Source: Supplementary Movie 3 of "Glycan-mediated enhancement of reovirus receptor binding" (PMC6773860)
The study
The authors use atomic force microscopy, biolayer interferometry and single-particle tracking to examine how reovirus attaches to two cell-surface receptors, alpha-linked sialic acid and JAM-A, on model surfaces and living cells.

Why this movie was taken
It belongs to a set of four that track the strains T3SA+ and T3SA- with or without free sialic acid (Neu5Ac). Here it is T3SA-, a strain with a point mutation (P204L) in the sialic acid-binding site of its attachment protein, without Neu5Ac. Two cell types are co-cultured, both expressing JAM-A: unlabelled CHO-JAM-A (grey, transmitted light) and sialic acid-deficient Lec2-JAM-A (red, mCherry-actin). Virions carry Alexa Fluor 488 (green). Drawn tracks are black on CHO-JAM-A and white on Lec2-JAM-A cells. Single-panel confocal view focused on the upper cell surface, at room temperature, starting immediately after virus addition; one image every 13.32 s for about 30 min (118 frames in the file, about 26 min at that interval). Scale not given.

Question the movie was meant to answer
How do individual T3SA- particles behave on the surface of each cell type when no free sialic acid is added?

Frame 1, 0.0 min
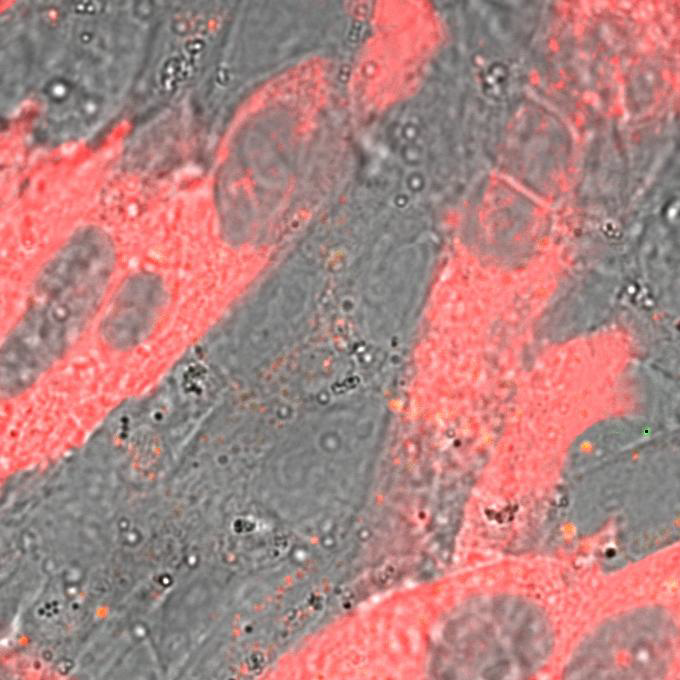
Reovirus normally attaches through its trimeric σ1 protein, which grips surface glycans with its shaft and JAM-A with its head. In other work on serotype 3 strains, quick, low-affinity contacts with sialic acid hold a virion at the membrane until σ1 engages JAM-A more tightly, and uptake follows. T3SA- carries P204L in the glycan site, so JAM-A should be its main known handle here. The host cells test this: CHO-JAM-A cells display sialic acid, whereas Lec2 cells cannot load CMP-sialic acid into the Golgi and so make glycans lacking it. If the mutation really disables sialic acid binding, the virus should treat both surfaces alike. Whether particles dwell, diffuse or leave is what the tracks will report.

At the start, the two cell types form a closely packed, interlocking layer. Lec2-JAM-A cells fill their cytoplasm with mCherry-actin, leave their nuclei dark and push ragged, actin-rich edges against unlabelled CHO-JAM-A neighbours, which contain many vesicles and granules. Just one virion is marked, over a CHO-JAM-A cell beside a Lec2-JAM-A lobe, as expected when virus has only just arrived. Scattered puncta inside unlabelled cells are probably autofluorescent lysosomes or engulfed debris, not entered virus. One position cannot yet distinguish binding from passing contact.

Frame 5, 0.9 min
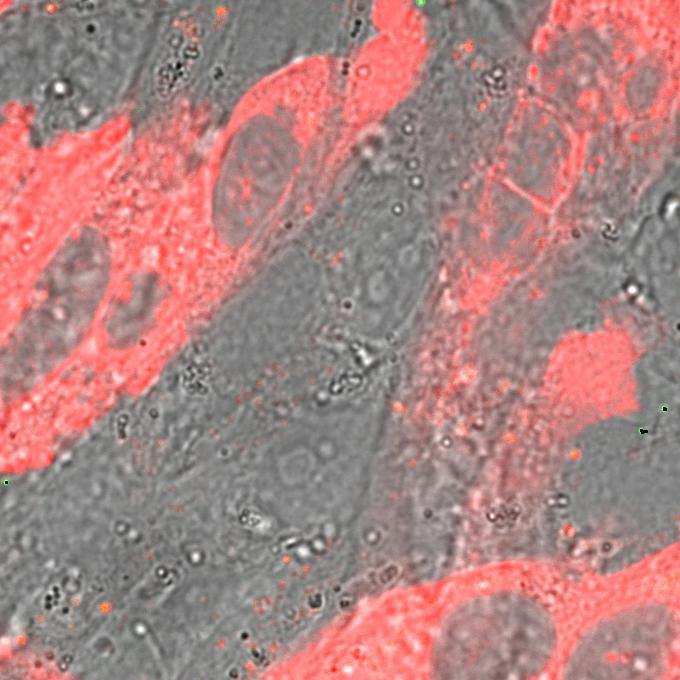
T3SA- virions are starting to hold onto the cell layer. The first virion's track has grown into only a short stub over nearly a minute, whereas a free particle of about 85 nm would diffuse many micrometres in that time, so passing contact is now unlikely. A second virion landed nearby by 0.2 min and has scarcely moved since. A third is newly marked on the CHO-JAM-A side of a border with a Lec2-JAM-A cell, one image after it was still a streak. A fourth, untracked, appears at 0.7 min beside the tip of a Lec2-JAM-A process at the field edge and is still there. Brief streaks beside the first virion are probably unbound particles crossing during the scan.

This confinement fits σ1's head gripping JAM-A, perhaps at several copies and with JAM-A restrained by cortical scaffolds, but the movie cannot exclude leftover glycan binding or another contact. Four particles are too few to infer a preference for CHO-JAM-A. The mCherry-actin signal in thin Lec2-JAM-A regions fades and partly recovers, more likely from shifting focus than actin disassembly.

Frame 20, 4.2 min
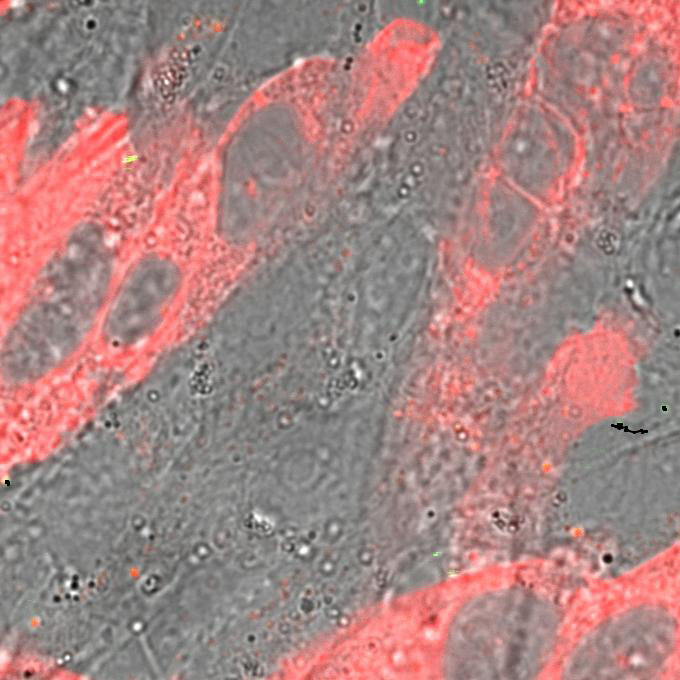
The T3SA- virion that landed beside the Lec2-JAM-A lobe shows that holding on need not mean standing still. It moves across CHO-JAM-A membrane toward the lobe, quickly until about 1.3 min, then more slowly until about 2.7 min, and thereafter jitters and backtracks near the border. Its neighbour and the virion at the opposite border barely move. JAM-A-bound virus could drift with receptor or cortical flow, then be trapped where JAM-A is anchored or enriched at cell contacts. Brief rebinding along the surface would look similar at 13 s sampling, and one directed run could still be chance.

No virion has earned a track on Lec2-JAM-A cells, although short streaks appear over them at 2.0 and 4.2 min, from particles passing or just landing. Virus therefore seems to reach both surfaces, but three tracks cannot establish a preference.

Meanwhile the Lec2-JAM-A process at the field edge thins, withdraws and spreads again as a rounded, actin-rimmed lobe. The untracked virion that landed beside its tip stays exactly where it was throughout, so that process's moving actin is not what holds it in place; thin neighbouring membrane or matrix could.

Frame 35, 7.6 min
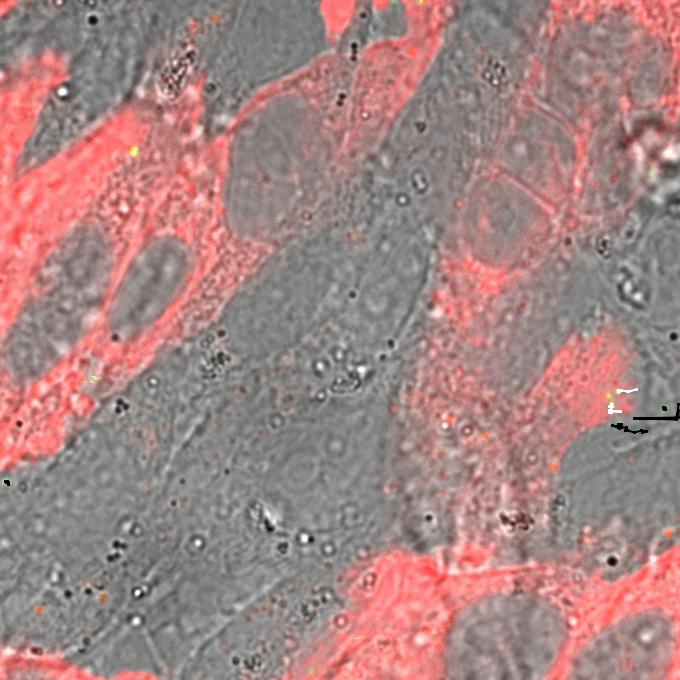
T3SA- virions are now holding onto the Lec2-JAM-A side too, as expected if JAM-A, which both cell types share, can capture virus without sialic acid. The particle that was a streak over the large Lec2-JAM-A cell at 4.2 min is a compact spot by 4.7 min and stays almost in place through 7.6 min, where a dense actin margin meets a granular neighbour. A second, untracked one settles at the CHO-JAM-A-facing margin of the lower Lec2-JAM-A cell.

Two Lec2-JAM-A tracks appear at the lobe's edge by 5.6 min. Both virions first step inward from the edge, then one turns along the lobe with a smaller spot just ahead of it. Inward movement by both would fit membrane or cortical flow carrying bound JAM-A, though two particles could agree by chance. A nearby CHO-JAM-A track includes a long straight jump and ends at once, probably a loosely held or passing particle. The older CHO-JAM-A tracks scarcely lengthen, fitting confinement.

Meanwhile one Lec2-JAM-A margin draws back, opening a gap, while other processes spread. The settled virion does not follow, so local anchoring is plausible. A rounded, refractile body appears beside the rounded Lec2-JAM-A cells between two successive images at 6.0 and 6.2 min, too abruptly for local growth, so it is probably a detached dead cell or debris landing.

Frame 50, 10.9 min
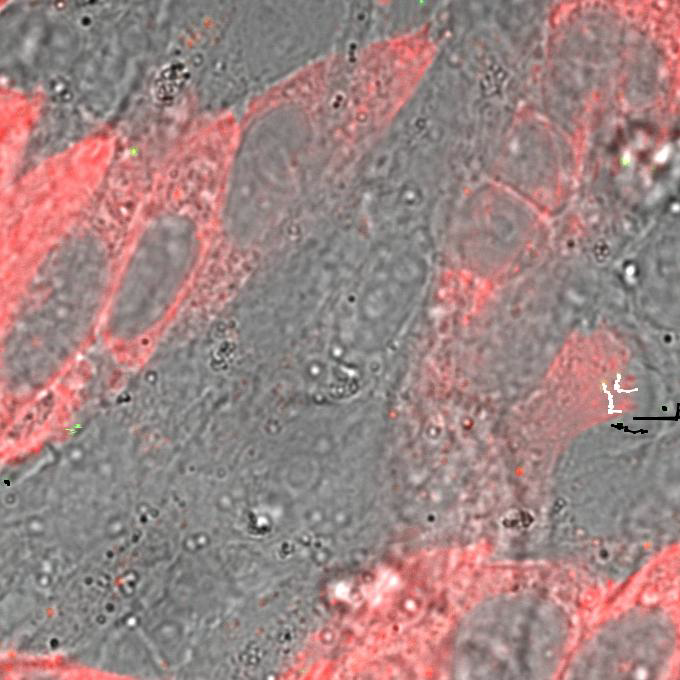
T3SA- virions on the Lec2-JAM-A lobe move together rather than wandering independently. From 7.6 to 10.9 min both tracked virions creep the same way, side by side along the lobe, gaining short steps in roughly one direction. A shared drift fits virus held by JAM-A in membrane or cortex that is itself flowing; independent diffusion would not usually align, but two particles are weak evidence. The nearby CHO-JAM-A tracks gain nothing, yet label still surrounds the nearly stationary ones beyond 10 min, so those flat tracks report virions that are still held. Only the particle that made the long jump is gone.

The settled, untracked virion stays put through 10.9 min while the dense actin margin of the adjacent Lec2-JAM-A cell slides away beneath or beside it. It therefore is not riding that actin. It could be held on thin membrane of a neighbouring cell, or even on exposed matrix, so its binding to Lec2-JAM-A is uncertain. Another virion arrives blurred at 10.2 min beside the rounded refractile body and then holds its place.

Elsewhere, streaks come and go, probably brief encounters. Lec2-JAM-A cells retract: a spindle-shaped cell tapers to a free tip, and one margin develops bright, refractile bulges from about 9.8 min, perhaps blebs or ruffles.

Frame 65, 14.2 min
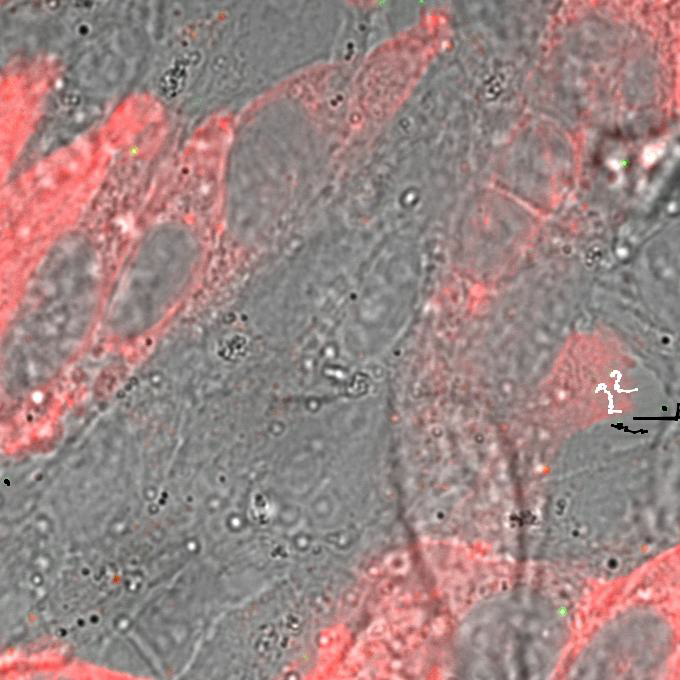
A T3SA- virion stays anchored while its host's actin margin reverses and advances past it. The Lec2-JAM-A cell beside the settled, untracked virion starts pushing its margin back out by about 13 min and reaches the virion as a rounded lobe by 14.2 min. The virion is carried by neither the earlier retreat nor this advance, which strengthens the case that it is held by something other than the moving edge: JAM-A on an underlying or neighbouring thin cell, or matrix. A fainter virion at the lower Lec2-JAM-A cell is likewise left on thin membrane when that cell's dense actin draws back between about 11.5 and 13 min, although it drifts a little.

On the tracked lobe, both white tracks hook inward over the same minutes and then slow. The hooks again resemble each other, which favours a common drift of the membrane that carries them, before both become confined. The black tracks do not grow. The virion beside the rounded refractile body stays put while the body's bright parts shift around it, so it is probably not stuck to the body itself. A new spot over a Lec2-JAM-A cell is too recent to call bound.

The refractile bulges vanish by about 12 min. Similar patches then appear briefly over other cells, so some may have been drifting debris rather than the blebs or ruffles I suggested.

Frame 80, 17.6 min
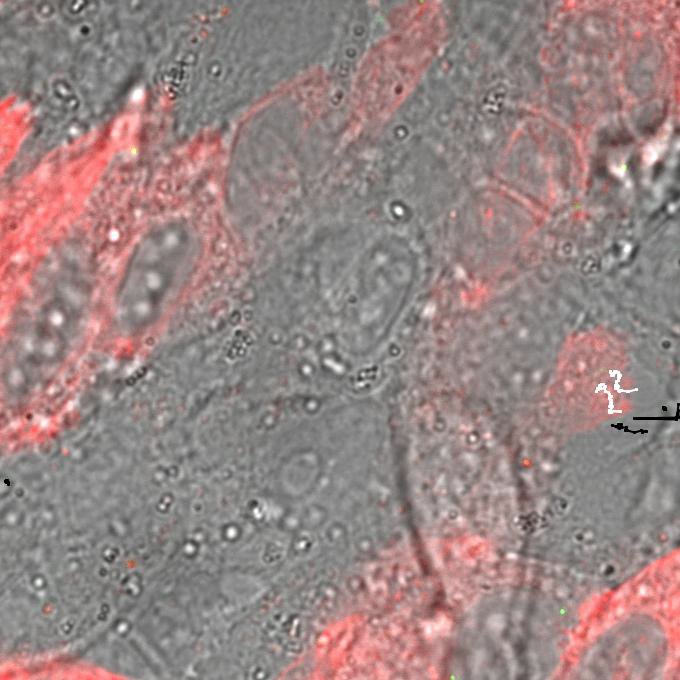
T3SA- virions can stay attached to the Lec2-JAM-A side for minutes without sialic acid. The spot over the lower Lec2-JAM-A cell, first seen at 14.0 min, keeps its place beside the nucleus through 17.6 min, so it is now probably bound. JAM-A is the likely anchor, although nonspecific sticking or early uptake could also immobilize it. Another spot enters at the lower edge of the field on the same cell by 16.9 min and stays with small shifts.

The long-settled virion also holds while the actin-rich Lec2-JAM-A lobe beside it collapses again. The lobe loses actin on one flank by 15.3 min, then narrows to a pointed process by 17.6 min, probably as protrusion gives way to contraction. The virion lies at the boundary with a granular Lec2-JAM-A cell, whose thin membrane may hold it, though matrix remains possible.

All drawn tracks are essentially unchanged. Label around the two stationary CHO-JAM-A virions, fading earlier, is no longer detectable by 14.9 min, so their tracks no longer report bound virus; release, uptake, bleaching or loss of focus could each explain this. A streak near the tracked lobe at 16.0 min is probably a passing particle. The spindle-shaped cell's tip broadens and extends, so remodelling continues without carrying the settled virions along.

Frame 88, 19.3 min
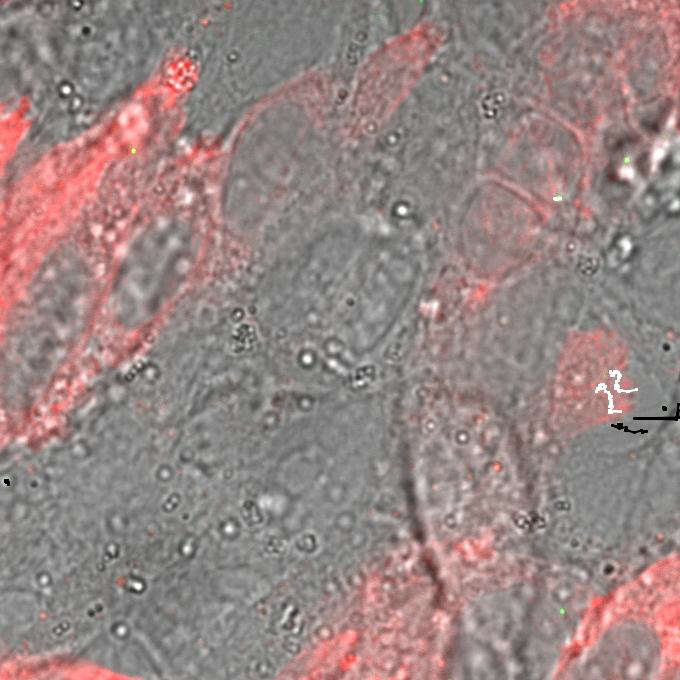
T3SA- virions are still being captured on Lec2-JAM-A membrane well after virus was added. A dim spot first sits on an actin-rich edge beside the two rounded Lec2-JAM-A cells from 17.6 to 18.2 min. As it vanishes, a brighter one appears a short distance away at the border between those cells at 18.4 min, probably the same virion hopping to a firmer hold, though it could be a second. By 19.3 min it has a white track of only a tiny stub. This confinement fits JAM-A anchoring, perhaps at the cell contact where JAM-A often concentrates, but less than a minute of tracking is too short to tell lasting attachment from a brief stop. The older drawn tracks do not grow, and the virion over the lower Lec2-JAM-A cell stays put. The spot near the lower edge of the field dims after 18.4 min.

The long-settled virion also holds its place while the nearby pointed Lec2-JAM-A process switches back to protrusion. By 18.2 min the process reaches a cluster of granules beyond its tip, and by 18.4 min mCherry-actin surrounds the granules. The cell may be wrapping debris in a phagocytosis-like response, although actin simply spreading over or under it would look similar. The virion does not travel with this advance, again favouring an independent anchor.

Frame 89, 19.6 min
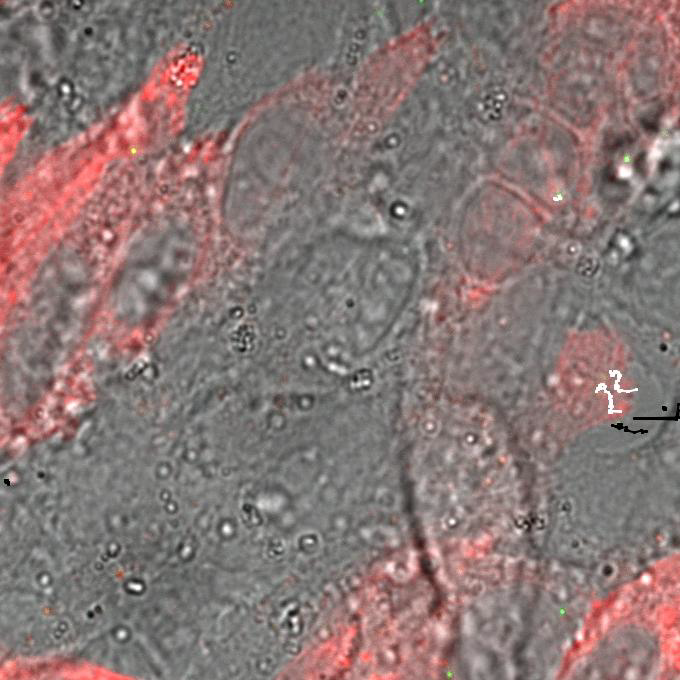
T3SA- virions remain confined over this single 13 s step. The newly tracked particle at the border between the two rounded Lec2-JAM-A cells keeps jittering on the spot, so its white track thickens slightly into a small knot instead of extending. That is what a JAM-A tether with little slack would produce, but the added time is too brief to rule out a temporary stop. The long-settled virion, the one over the lower Lec2-JAM-A cell and the one beside the refractile body all hold their places. The spot near the lower edge of the field brightens again almost where it sat at 18.4 min, so it is more likely the same virion returning to focus than an arrival.

The transmitted-light texture of every cell changes abruptly at this step while the mCherry-actin pattern changes no more than between ordinary frames, so this is a focus or optical change rather than a cellular response. Near the settled virion, the Lec2-JAM-A process still surrounds the granule cluster with mCherry-actin. Its flank looks patchier, but neither engulfment nor simple spreading gains support.

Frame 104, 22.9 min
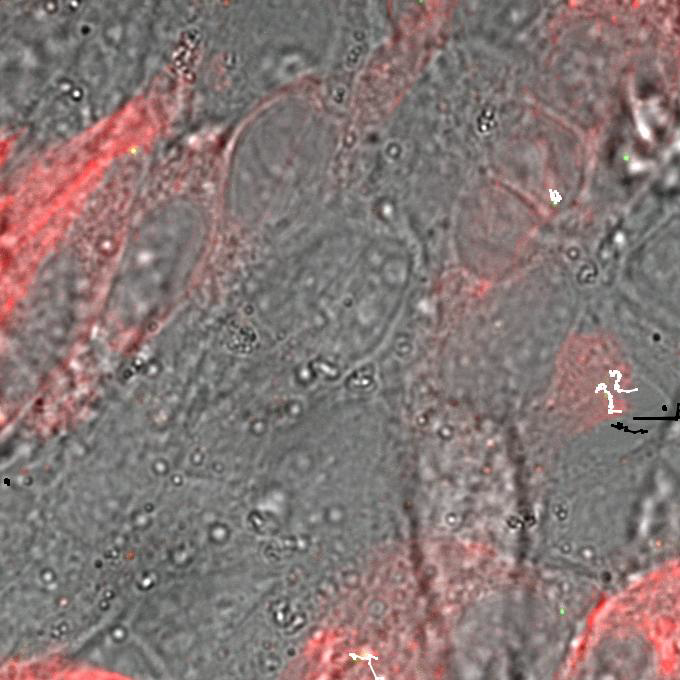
T3SA- virions do not all hold equally tightly to Lec2-JAM-A membrane. A new arrival, first visible at the lower edge of the field by 20.2 min, gains a white track that starts with a relatively long step inward and then shuttles sideways over a short stretch of actin-rich cell. That could be JAM-A diffusing with its virion until it is trapped, or release and rebinding. The virion at the border between the two rounded cells instead only thickens its knot, so its confinement now exceeds four minutes and a brief stop is unlikely. The older spot near the lower edge shifts slightly inward by 20.2 min, when it and the new arrival are both visible, and is then lost. It is therefore a separate virion that was held for about three minutes before release, uptake or loss of focus.

The Lec2-JAM-A process beside the long-settled virion withdraws most of its mCherry-actin from the granules by 22.9 min and leaves them behind. This weakens my engulfment idea and favours transient spreading over or under debris. The virion again stays put, while the spindle-shaped cell extends its tip.

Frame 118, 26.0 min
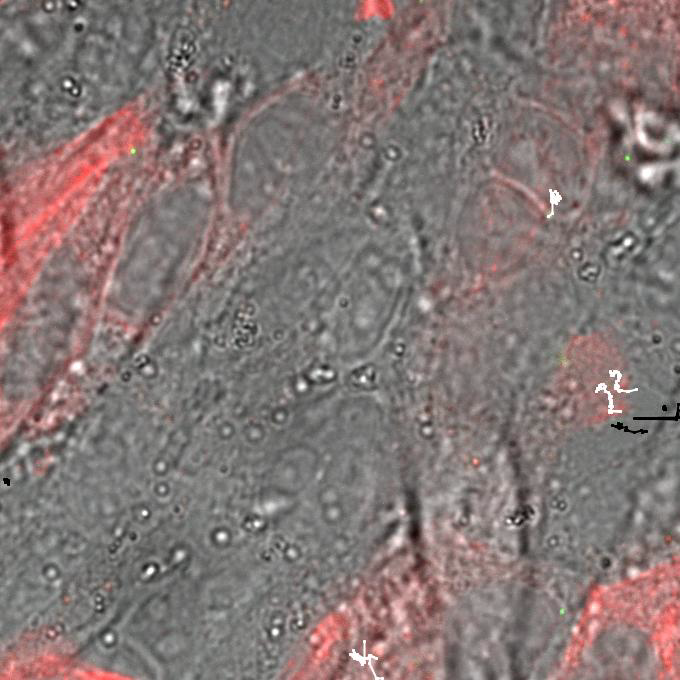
T3SA- virions stay attached to Lec2-JAM-A cells, yet individual tethers can give way. The virion at the border between the two rounded cells keeps its tight knot until about 25.5 min, then gains a short tail along the contact by 26.0 min. It may have slipped with JAM-A or briefly unbound and rebound, although its label is now faint and a tracking link to another particle would look the same. The virion on the lower cell shuttles back and forth, adding short branches while the actin beneath it becomes coarser and wrinkled. It is therefore confined but not frozen. On the first tracked lobe, an intermittent, untracked spot retraces part of the older route up to 24.9 min, so virus still visits that membrane.

The long-settled virion holds while the adjacent process finishes withdrawing and refractile material appears beyond its tip. The virion beside the rounded refractile body also keeps its place although the body's bright parts have moved away from it, and a new actin-rich process enters the field from about 24.4 min.

Overall, the few virions bind both cell types without obvious dependence on sialic acid, consistent with JAM-A attachment. The drawn black tracks outlast the label of the virions that made them, so this movie alone cannot compare dwell times or prove that JAM-A is responsible.

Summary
T3SA- reovirus carries a σ1 attachment protein mutated in its sialic acid site, leaving JAM-A, which both cell types express, as its main known handle. Virions first hold onto CHO-JAM-A membrane (0–0.9 min). One drifts toward a Lec2-JAM-A lobe until about 2.7 min, then jitters, while others barely move. By 5.6 min, two virions are tracked at the edge of that lobe. Both step inward, creep side by side along it and hook inward by about 14 min, as if carried by one drifting membrane. On CHO-JAM-A, one long jump ends by 6.0 min; the two stationary virions add little to their tracks but keep visible label beyond 10 min, losing it by 14.9 min. Later virions reach other Lec2-JAM-A cells: one knots at a cell border from 18.4 min and slips at 26.0 min, and another shuttles over actin-rich membrane from 20.2 min. Several untracked virions scarcely move, including one from 4.7 to 26.0 min beside a Lec2-JAM-A margin that repeatedly retracts and protrudes. JAM-A tethering with limited mobility would explain most of this behaviour, but the receptor itself was never seen.

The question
The movie answers this partly. T3SA- particles are few. On both cell types they mostly stay confined or move in short steps, with occasional larger jumps. CHO-JAM-A examples are clearest at 0.9–7.6 min, and Lec2-JAM-A examples at 5.6–14.2 min and 18.4–26.0 min. Sialic acid is therefore not obviously needed for capture, and its presence on CHO-JAM-A cells does not visibly increase binding of this mutant. With about four tracked particles per cell type, I cannot compare affinity, diffusion or dwell time, and a drawn track stays on screen after its virion is lost. In the matching T3SA+ movie without Neu5Ac, about 20–40 lasting spots are seen at sampled times, against 4–7 here, which fits an intact glycan site aiding capture. Virus dose and field differ, however, so this is only suggestive. Testing JAM-A requires blocking it.

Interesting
First, virions stay fixed while Lec2-JAM-A actin moves past them: the long-settled one (4.7–26.0 min), one at the field edge from 0.7 min to the end, and one from 10.2 min beside debris. Their anchors may be underlying cells or matrix. I am confident that they stay put, but not about what holds them. Membrane and matrix labels with z-stacks could locate the anchors, and anti-JAM-A antibody could test the tether.

Second, the two virions on one lobe follow similar paths (5.6–14.2 min), and an intermittent spot later retraces part of that route. Membrane or cortical flow could carry JAM-A-bound virus, but particles are few, so confidence is low to moderate. Tagged JAM-A, a membrane label, faster imaging and a tail-deleted JAM-A would separate flow from diffusion.

Third, one Lec2-JAM-A process alternates between protrusion and contraction over minutes and covers granules from 18.4 min before leaving them by 22.9 min. It could be probing debris or simply ruffling over it. The remodelling is clear, but its link to virus or granules is not. Virus-free controls, added beads and Arp2/3 inhibition would separate these possibilities.

